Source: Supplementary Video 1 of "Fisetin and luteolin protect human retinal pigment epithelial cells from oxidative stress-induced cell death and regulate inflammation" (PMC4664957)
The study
The authors use the human retinal pigment epithelial cell line ARPE-19 to test how two plant polyphenols, fisetin and luteolin, act on cells under oxidative stress. They also compare cells kept in medium with and without serum.

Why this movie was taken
It belongs to the basic comparison of culture conditions; no stressor or polyphenol is described for it. Cells were split and plated on 12-well plates at 200,000 cells/ml/well. According to the text, Video 1 is the serum-containing medium (routine medium has 10% fetal bovine serum) and Video 2 the serum-free one; the medium is not printed in the two frames seen, so this rests on the text and file order. Single panel, grey-scale, unlabelled cells, inverted phase-contrast microscope used in brightfield, 20x. One picture every 10 min from about 2 to 13 h after plating; the last frame is printed 13h. Many movie frames are repeats. Scale bar 100 µm.

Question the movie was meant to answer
What do the cells do on the plate during the first hours after plating in this medium, in shape, position and contact with the surface, and when?

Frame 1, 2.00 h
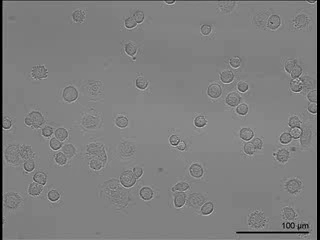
ARPE-19 is a line of human retinal pigment epithelial cells, which in the eye form an adherent monolayer behind the photoreceptors. Splitting a culture breaks the cells' contacts with the plate and with each other, and cortical actomyosin tension then rounds them up. To recover, a cell must settle, bind the surface through integrins, push out actin-driven protrusions and build adhesions that hold it flat. In adherent cells generally, serum helps because its fibronectin and vitronectin coat the plastic. The movie, probably the serum-containing condition, asks when each cell makes this transition, and whether it then moves or joins neighbours.

At about 2.5 h by the movie's printed clock, the population is caught at mixed stages. Most cells are still compact spheres, roughly 15–20 µm across, with the sharp outlines of thick, unspread bodies. Others have a fringe of small protrusions or blebs around the body, probably early probing of the surface. A minority have already flattened to about 30 µm or more, so thin that their unlabelled edges barely show. Attachment is therefore under way but not synchronous. Many cells touch in pairs or small clusters, which could reflect incomplete separation or chance settling rather than rebuilt junctions. One frame cannot tell which round cells are already anchored.

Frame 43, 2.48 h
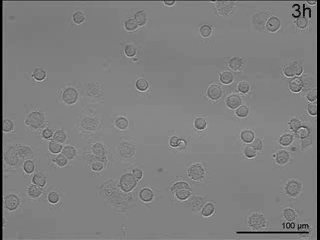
Over these 30 minutes (the frame's own clock now reads 3h) the cells try out the surface and let go again, with little net gain in spreading. Several fringed cells pull their protrusions in and become smooth, compact spheres, some between successive pictures, and a broader cell loses its fringe and shrinks to a small round body. Elsewhere, smooth spheres do the opposite and put out a fringe. This corrects my earlier reading: the fringe is a reversible state, not a sure step toward flattening. Probably actin-driven protrusion or blebbing is competing with actomyosin cortical tension, and contraction wins where adhesions are too few or too weak to hold the edge.

Most of the flattened cells stay flat and in place, so their adhesions probably hold. Most round cells barely travel either, though that does not prove anchorage. Some touching cells shift against each other, and one sphere moves onto a flattened neighbour, so contacts within clusters remain loose.

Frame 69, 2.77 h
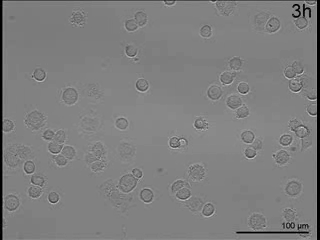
The cells keep switching between smooth and fringed states, but now a few are moving toward spreading. Three isolated smooth spheres put out knobby protrusions within about one 10-minute picture interval, one all around its edge and another mainly on one side. In the same interval, at least two fringed cells elsewhere become smooth again. The separate, rounded knobs look more like blebs, where pressure pushes the membrane off a contractile cortex, than a continuous lamellipodium, though brightfield cannot settle this. In other cells, blebs grow and retract within a minute or two, so pictures this far apart probably miss whole cycles.

Net spreading shows in a small cluster, where the compact bodies lose their sharp outlines and become broader and grainier, as expected if adhesions begin to hold them down. Next to another round cell, a faint flat cell also broadens slightly. The already flat cells stay put, and most spheres remain unspread, so the population is still poorly synchronised.

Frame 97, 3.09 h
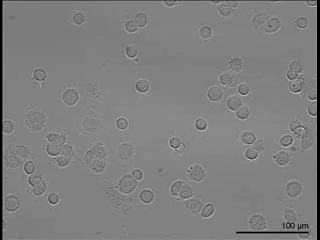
Neighbouring cells are now fitting closer together, while single cells still gain and lose their grip. In the grainy cluster that had begun to spread, the bodies close their gaps and press into one compact group with little gain in total area. In the five-cell cluster, the upper cells draw in against their neighbour, and in two pairs the partners shift around each other and meet along a broader contact. Cadherin adhesion strengthened by cortical tension could do this, but crowding by flattening bodies would look similar, and no junction is visible here.

An isolated fringed cell contracts within one picture interval from about 24 to 17 µm, leaving thin spikes around it. These are probably retraction fibres still fixed to the plate, so rounding need not mean detachment. Two touching cells elsewhere become fringed, one mainly on one side. The faint cell I described as broadening now regains a clear oval outline, so that gain was not stable. Most spheres remain unspread.

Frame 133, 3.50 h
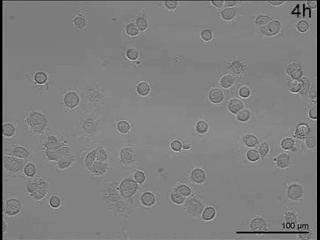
The cells are still cycling between contraction and protrusion, and touching cells can switch together. Within one picture interval the five-cell cluster, smooth until then, becomes fringed, grainy and broader. The pair just below it began earlier, its lower cell fringing and widening over the two preceding pictures, and now presses into a single ragged outline. Mechanical pulling through shared contacts could couple neighbours inside the cluster, but the pair's earlier start argues against one signal for both groups.

One cell makes a clear gain: a sharply outlined body next to a faint partner thins over a few pictures into a flat patch about 30 µm long, probably as its adhesions begin to hold. The faint cell that had regained its oval outline elsewhere also broadens again to 25–30 µm, so its spreading is intermittent.

Fringes retract in other places: two isolated or loosely neighbouring cells become smooth, and another flattened pair contracts to sharper ovals, so even flat cells can give way. The small cell ringed with spikes swells back into a fringed body on the same spot, which supports my guess that it stayed tethered.

In the compact grainy group, three cells now meet along clear, smooth boundaries and stay together. That fits stabilising cell–cell adhesion, although junctions remain unseen.

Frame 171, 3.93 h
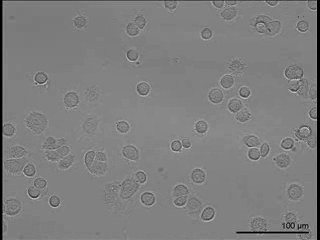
Contraction now follows the joint swelling of the touching cells, so that spreading did not hold. Within one picture interval the ragged pair below the five-cell cluster pulls in its fringe, and in the next its bodies round up and draw partly apart, exposing a small, flatter piece beside them. Their merged outline was therefore close packing, not firm union. The five-cell cluster also loses most of its fringe, separating into distinct bodies that still touch. Mechanical coupling remains possible, but the two groups do not keep step exactly.

An isolated fringed cell likewise contracts to a smooth oval about 24 µm long, while a previously smooth cell touching one neighbour puts out a fringe mainly on its free side, perhaps because contact suppresses protrusion. The three-cell group keeps its shared boundaries.

A smooth sphere appears on a flattened pair within one interval. It probably settled from suspension, suggesting that some cells are still unattached. Overall, net spreading remains small.

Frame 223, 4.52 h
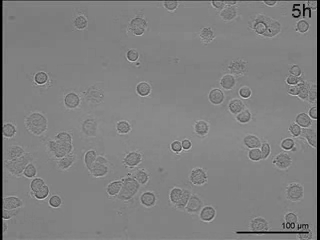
Two crowded groups separate while other cells pack together, so contacts are being remade faster than cells spread. Beside the flat cells at the edge of the field, a large round outline about 25 µm across becomes cleft within one picture interval and soon resolves into two bodies about 17 µm wide. Two touching bodies already lay there in the first pictures and had since slid over each other, so this is two existing cells parting, not cytokinesis. Just below, an overlapping mass likewise resolves into a smooth sphere and a smaller fringed cell.

A broadly flattened cell retracts against its neighbour into a compact oval, suggesting contractility overcame adhesions that had held it flat. The five-cell cluster draws into a tighter, lobed mass, and in another group two touching cells come under one fringed outline, one probably climbing over the other. The three-cell group stays together but opens a notch, so its boundaries are less stable than I suggested. Several isolated cells still gain or lose fringes.

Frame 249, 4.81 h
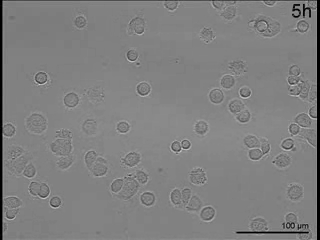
Contacts loosen and rearrange again, mostly in one step between successive pictures, with little net spreading. In the five-cell cluster, the top cell changes from a smooth, curved body into a patch of separate knobs, while its neighbours pack into a tighter, rounder group. Its cortex is probably blebbing; because the neighbours do not follow, this weakens my idea that touching cells switch together. Fragmentation could look similar at first, so later recovery is the test.

The pair below the flat cells swings about 40° yet stays in contact, as expected of cells adhering to each other more firmly than to the plate. Elsewhere, two pressed cells in a row part along a clear gap, so close packing still does not mean a stable junction.

Two isolated fringed cells become smoother and smaller, and another loses its even fringe for a one-sided bulge. The sphere on the flattened pair remains there, not yet spreading, while a protrusion extends beside it.

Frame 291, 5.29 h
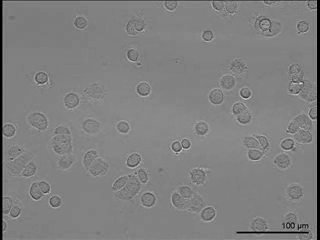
The knobby top cell of the five-cell cluster recovers: over about three successive pictures its knobs draw in and it becomes a smooth dome against its neighbours. That supports reversible blebbing and argues against fragmentation. Two isolated cells show the same contractile recovery at different speeds. One contracts from a knobby body about 23 µm wide to a smooth sphere of about 17 µm within one picture interval, while another first puts out an even fringe, then retracts it in steps to a smooth oval.

Contacts that had opened are closing again. The row of cells that parted packs into one broad group, its middle cell displaced to one edge as the outer two meet beneath it. Probably adhesion and crowding act together, but junctions remain unseen. Near the field's edge, a flat cell withdraws into a rounder body against two neighbours, and a broad isolated cell narrows to an oval. Spreading therefore remains reversible, and the sphere on the flattened pair still has not spread.

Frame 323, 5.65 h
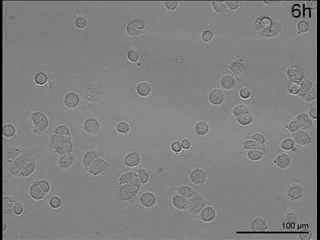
The frame's clock now reads 6h, and the cells are still rearranging contacts more than they are spreading. In one group of three, the cells slide into a stack. The upper one shortens into a dome, the middle one stretches into a bar across it, and a thin fringed margin persists along one side, probably lamella holding the plate. Pulling between neighbours and crowding could both align them so.

The row that had packed into one broad group divides again along a clear boundary, its upper cell lying across a rounder one, so that closure was temporary. A large cell near the field's edge also parts from two neighbours. Elsewhere, a fringed partner contracts into a compact pair with a sharp border.

A ragged, one-sided fringed cell becomes evenly fringed within about one picture interval. A knobby isolated cell, still about 30 µm wide, fades in contrast, suggesting that it is thinning onto the plate. The recovered dome of the five-cell cluster stays smooth, and the sphere on the flattened pair remains unspread.

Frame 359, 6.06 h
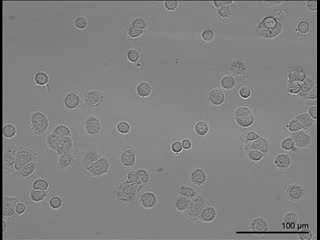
Contractile cells are still rearranging their contacts, but one cell in a group of three now spreads between its neighbours and the plate. Within one picture interval its compact body becomes ragged and broad. The cell above it then pulls into a smooth dome against the third cell, leaving the spreader a thin, fringed patch about 35 µm across. It may be adhering to the plate as its neighbours retract, although earlier gains of this kind reversed.

Other contacts are remodelled. A side-by-side pair pivots until its cells lie one above the other across a straight border, and a cleft pair resolves into two distinct bodies. In the stack of three, the bar-shaped middle cell becomes ragged, then rounds up beneath its shortened neighbour. One flattened cell contracts into a sharp oval around the unspread sphere.

The whole last picture is crisper, as the first one was, probably from video encoding rather than the cells, so the widespread graininess is not biological. The knobby cell regains contrast without changing width, so its earlier fading is weak evidence of thinning.

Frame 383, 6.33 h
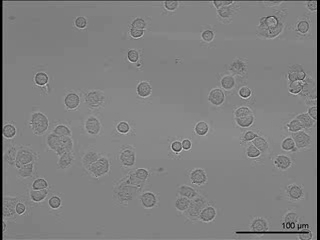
Two cells thin out against the plate within one picture interval, although contraction continues nearby. In the group where one cell had spread, that cell stays broad, and one of the two domes beside it loses its smooth curve and becomes a faint, angular wedge under the small round cell, meeting the spreader along a straight border. The spreading has therefore held so far, and a neighbour may be flattening against it, though overlap could look similar. In the cluster at the field's edge, a compact cell fades into a thinner patch. The whole field is less crisp than in the previous picture, so part of the fading is an imaging effect; the dome's changed outline is not, and actin-driven protrusion held by new adhesions could produce it.

The flattened cell around the unspread sphere loses its smooth oval contour and becomes ragged again, so its contraction was reversible.

In the stack of three, the fringed margin withdraws, the middle cell narrows, and the lower cell swings into a wedge against it along a straight border. That suggests neighbours gripping each other as plate contact is lost, but such borders have reopened before.

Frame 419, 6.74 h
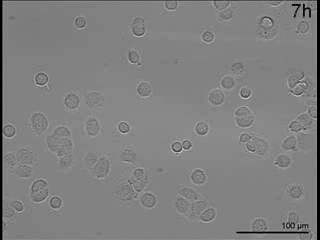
Spreading now extends to new cells, but only one earlier gain holds. Near the field's edge, a grainy cell beside a crisp neighbour broadens, then fades over two picture steps into a sheet so thin that its margin almost disappears. Its neighbour stays sharply outlined, so focus is an unlikely cause; actin-driven protrusion held by new adhesions is more probable. In a group of three nearby, one cell lengthens to about 30–35 µm while the lower partner shrinks in outline and tucks against or over it. Pulling or overlap by that partner could contribute.

Beside the broad spreader noted earlier, the neighbour I thought it had recruited is again a distinct body with a clear border, so that was transient spreading or overlap. The spreader itself stays broad.

Elsewhere a fringed cell contracts, and a pair tilts and meets along a longer border. The sphere remains round while the flattened cells beneath it draw in, and most isolated spheres are unchanged.

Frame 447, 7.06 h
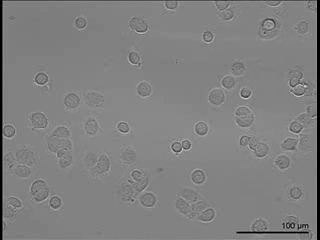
The elongated cell in the group of three loses its spread shape, probably because contraction overcame adhesions too weak to hold it. Within one picture interval it shortens from about 30 µm to a round body of about 20 µm, and the three cells then line up as a chain of distinct bodies still in contact. Its lengthening was therefore temporary.

Spreading advances elsewhere. In the cluster at the field's edge, the middle cell fades into a thin, ragged patch in the latest picture while its neighbour stays crisp, and the sheet below it remains thin. The sheet's crisp neighbour becomes angular, with drawn-out corners, suggesting tension between a few local anchor points. Beside the broad spreader, which largely holds, a partner stretches into a smooth-edged, elongated body under a small round cell; overlap could exaggerate its length.

Elsewhere, a stacked pair pivots, one cell loses its side bleb, and another becomes fringed. The sphere on the flattened cells stays round, as do most isolated spheres.

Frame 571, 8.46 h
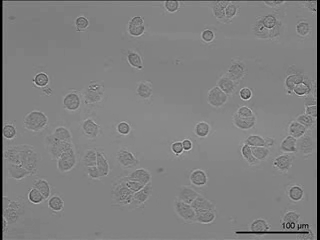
Spreading now advances mainly in groups, and unspread cells begin to flatten when they join one. A sphere that had stayed smooth and round beside the broad spreader since the first picture comes to touch the group, turns ragged, and within about two pictures flattens into an angular wedge along a straight border. Contact may have helped it grip the plate, although one case could be chance. Within the same group the small round cell loses its separate outline, probably flattening or sliding in. Elsewhere three isolated cells meet end to end and broaden into a diagonal chain with clear borders.

The earlier chain of three folds into a compact triplet in about two picture steps. Its cells then hold a Y-shaped meeting point while thin protrusions extend from their free sides, as if adhesion anchors the shared borders while actin pushes outward; no junction proteins are visible. Three cells at the opposite edge fade and widen into a common sheet about 45 µm across, and the tight pair below them turns by roughly 90° without parting.

One isolated cell draws out into a pointed spindle, an early sign of polarity, while a broad, faint cell becomes more compact and grainy. The sphere on the flattened cells stays round, though the cells beneath broaden. Many isolated spheres are unchanged.

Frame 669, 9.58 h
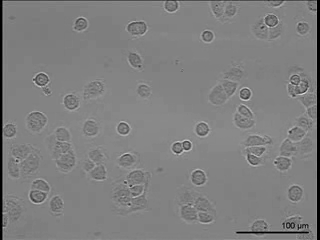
Spreading continues mainly inside groups, but the cells within them still slide and pull apart. In the triplet beside the edge cluster, the outer cell rounds and slips under its partners over several pictures, turning the Y-shaped meeting point into a stack, so that junction was less settled than I suggested. Another triplet opens into three rounded bodies.

Elsewhere, the diagonal chain holds its contacts: its middle cell becomes a wedge between straight borders while the top cell fades and thins. In the broad spreader's group, a thin sheet with drawn-out corners extends along one side, probably actin protrusion held by a few local adhesions. In the edge cluster, an angular cell lengthens until it meets an isolated fringed cell, bringing another single cell into contact. The cells under the unspread sphere also meet along a clear line; a gradual change of focus sharpens such borders across the field.

In the domed group near the edge, a body about 17 µm across gradually emerges as a sharp sphere, probably a cell squeezed upward or rounding. The spindle keeps its pointed outline, so its elongation has lasted about two hours, without visible migration. Most isolated spheres remain unspread.

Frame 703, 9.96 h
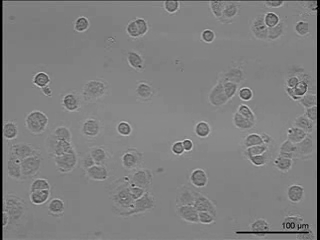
Two cells that had shared one outline show their border again: an isolated oval about 30 µm long resolves over several pictures into two touching bodies, each about 20 µm across. This is not a division, because the first pictures show the same two cells apart and an internal edge or notch kept marking them while they overlapped. Their common axis also turns by about 30°, continuing a slow rotation, so the partners are moving around each other while staying in contact.

Spreading remains a contest between adhesion and contraction. In the broad spreader's group, the strip along one side withdraws while the lower cell enlarges into a thin wedge with drawn-out corners, suggesting that anchorage has been redistributed. Another cell pulls its body in to about 20 µm but keeps a faint one-sided skirt, probably lamella still gripping the plate. In the stack of three, the stretched top cell rounds into a dome, leaving a small ragged piece beside it.

The sphere that emerged in the domed group loses its sharp outline while another round body beside it sharpens. The sphere on the flattened cells becomes slightly pointed toward the border between them but stays compact, as do most isolated spheres.

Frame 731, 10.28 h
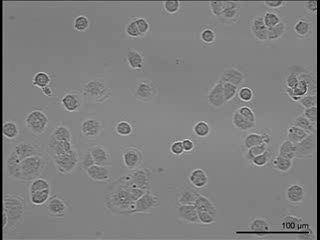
The sphere on the flattened pair starts to join it. Within one picture step it loses its sharp round outline and becomes grainy and angular, seated in the angle between the two flat cells, which fits a cell beginning to adhere to its neighbours and spread after hours of staying round.

Thin lamellae now show around several single cells as well as in groups, which fits actin-driven protrusion gaining on cortical contraction. An isolated cell with a compact body gains a faint, nearly even skirt about 30 µm across. The cell with a one-sided skirt rounds up inside a more even rim, and a broad, grainy cell shows a curved edge on one side. This picture is crisper over the whole field, so some rims may only have become visible; that would not explain the pointed corner that another cell draws out beside them.

The visible margin of the broad spreader's group widens from about 60 to 75 µm, with thin edges on several sides. Part of that gain is probably visibility too, because traces of the margin showed one picture earlier.

In the diagonal chain, the faded top cell regains a clear outline and border, so its thinning may not have lasted. Many small spheres remain unspread.

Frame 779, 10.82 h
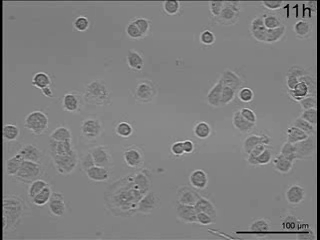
The sphere on the flattened pair keeps joining it: its contrast falls and its body widens slightly, while its round edge is replaced by a smooth shared border with the flat cells beneath. It is probably flattening into place between them, so my suggestion that it was starting to spread is supported.

Single cells lose some of their new reach, while the broadest group keeps its hold on the plate. The cell that had drawn out a pointed corner pulls it in over a few pictures and ends as a smooth oval, and the grainy cell's curved edge fades back to a ragged margin. Cortical contraction probably overcame young adhesions there, although one skirted neighbour keeps its rim.

In the broad spreader's group, one cell becomes a thin, rounded sheet beside a more distinct partner. The triplet near the opposite edge draws in part of its faint outer margin, and its cells meet along clearer borders, perhaps pulled inward by tension through shared contacts. Just below, the tight pair pivots on, and the cell beside it lengthens and becomes lobed.

Two small spheres elsewhere press together into a figure of eight without spreading, so cell–cell contact can grow without much plate adhesion. Many isolated spheres remain unspread.

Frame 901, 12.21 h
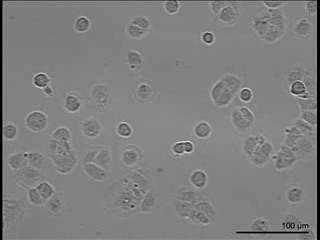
Spreading gains most inside groups, and touching cells show that they can move without losing each other. The sphere that landed on the flattened pair completes its spreading: it becomes a flat, straight-sided cell meeting its neighbours at a cross-shaped point, then the borders fade as all become flatter and grainier. It had stayed round for about six hours after landing, but flattened in about one.

At the other edge, the fringed cell reached earlier by its neighbour flattens against the edge cluster to about 35 µm. In the left-hand triplet, two cells round up side by side while the lower one thins into a faint sheet reaching toward the pair below. That pair swings steadily by about 80–90° with its shared border intact, in the same direction as before; since its early contact it has made about one and a third turns. Mammalian cell pairs in culture rotate when both partners are motile, adhere strongly and are confined (PMC10259515), so traction against the plate is a plausible motor.

Contraction still competes: the diagonal chain pulls into a compact oval, probably by shared cortical tension, and in the domed group one cell stays a dark, sharp sphere. The smallest isolated spheres remain round.

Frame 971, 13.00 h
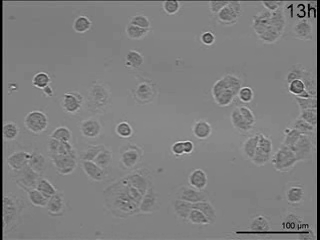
By 13 h, cells in groups are mostly holding their contacts and flattening, while many single cells still fail to spread. In the four-cell group near the field's lower edge, the cells settle over several pictures into flat bodies with clearer, straighter borders. Cell–cell adhesion balanced by tension would produce this, though no junctions are visible. The broad spreader's group keeps its thin outer margin, so its plate adhesions hold. The rotating pair turns little further and packs against the cell below, still in contact. The sphere that landed on the flattened pair stays incorporated, with no separate outline left.

The diagonal chain stays compact and becomes rounder and grainier. One isolated smooth cell becomes knobby on one side, while another fades, probably thinning; the smallest isolated spheres, and a dark one in the domed group, remain round.

In this movie, reversible probing dominates early, and lasting spreading emerges mainly in groups after about 6.5–8.5 h by the printed clock. Three cells that had stayed unspread flattened only after joining neighbours, which suggests that contact promotes spreading; better-placed cells could also meet neighbours more often, so adhesion would have to be measured.

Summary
ARPE-19 cells rebuild their hold on the plate after splitting: actin-driven protrusions and integrin adhesions must overcome the cortical tension that rounds detached cells. Times here follow the printed clock, which runs 0.2–0.5 h ahead of the frame labels; pictures are 10 min apart, from about 2.5 to 13.2 h. At the start, spheres, fringed cells and a few flat cells coexist. Until about 6.5 h the cells mostly probe and retract: fringes come and go, some within one interval, and even flat cells contract to ovals by 4 h. From about 6.5–8.5 h, thin sheets last longer, mainly within groups, while neighbours slide and pivot. Single cells then join and flatten: a neighbouring sphere at about 8.3–8.7 h, a fringed cell between about 9.8 and 12.5 h, and a sphere that had landed on a flat pair near 4.2 h, which flattens between about 10.3 and 11.3 h. By 13 h several groups are flat with clear internal borders, and one spans about 70 µm. Many single cells remain round. No division is seen.

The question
The movie answers this partly. In shape, cells alternate between smooth and fringed states until about 6.5 h, then groups flatten increasingly. In position, most single cells barely travel, while grouped cells slide, stack and rotate. In contact with the surface, lasting thin margins suggest adhesion, clearest in the broad group from about 10 to 13 h, and a few isolated cells have wide rims. Focus drifts near 9–10.5 h and makes rims and borders easier to see, so their first appearance there is not a safe time. Attachment itself is not measured, so no single attachment time can be given.

In Video 2, serum-free by file order, cells stay mostly compact and no comparably broad sheet forms. The area covered by cells stays at 19–20% of the field, against a rise from about 32 to 40% here. This fits serum supporting spreading, but Video 2 starts with about 40 cells instead of 70, and part of the rise here comes with the focus change, so serum is not isolated as the cause.

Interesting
First, two touching pairs rotate without parting. One turns by about one and a third turns in one direction from 4.5 to 12.5 h. An isolated pair makes about one turn from 6.3 to 13.2 h, mostly before 10 h; its cells overlap on the way, and the border that reappears near 10 h mimics a division. Rotating pairs of mammalian cells in culture depend on motility, strong cell–cell adhesion and confinement (PMC10259515). Confidence is high for the rotation, low for the cause. Cadherin blocking and traction microscopy would test it.

Second, groups flatten more durably than most isolated cells, and three unspread cells flatten only after joining neighbours. Cadherin contacts or matrix laid down by neighbours may stabilise spreading, although better-attached cells may simply cluster. Confidence is fairly high for the sequence, low for the cause. Controlled plating density and cadherin blocking would test it.

Third, some small spheres stay in place, unspread, from 2.5 to 13 h. They could be damaged, weakly adherent or held round by tension. Two of them press into a figure of eight, so cell–cell contact can grow without spreading. Confidence is high for persistence, low for mechanism. Viability dyes, gentle washing and low-dose ROCK inhibition would separate these.

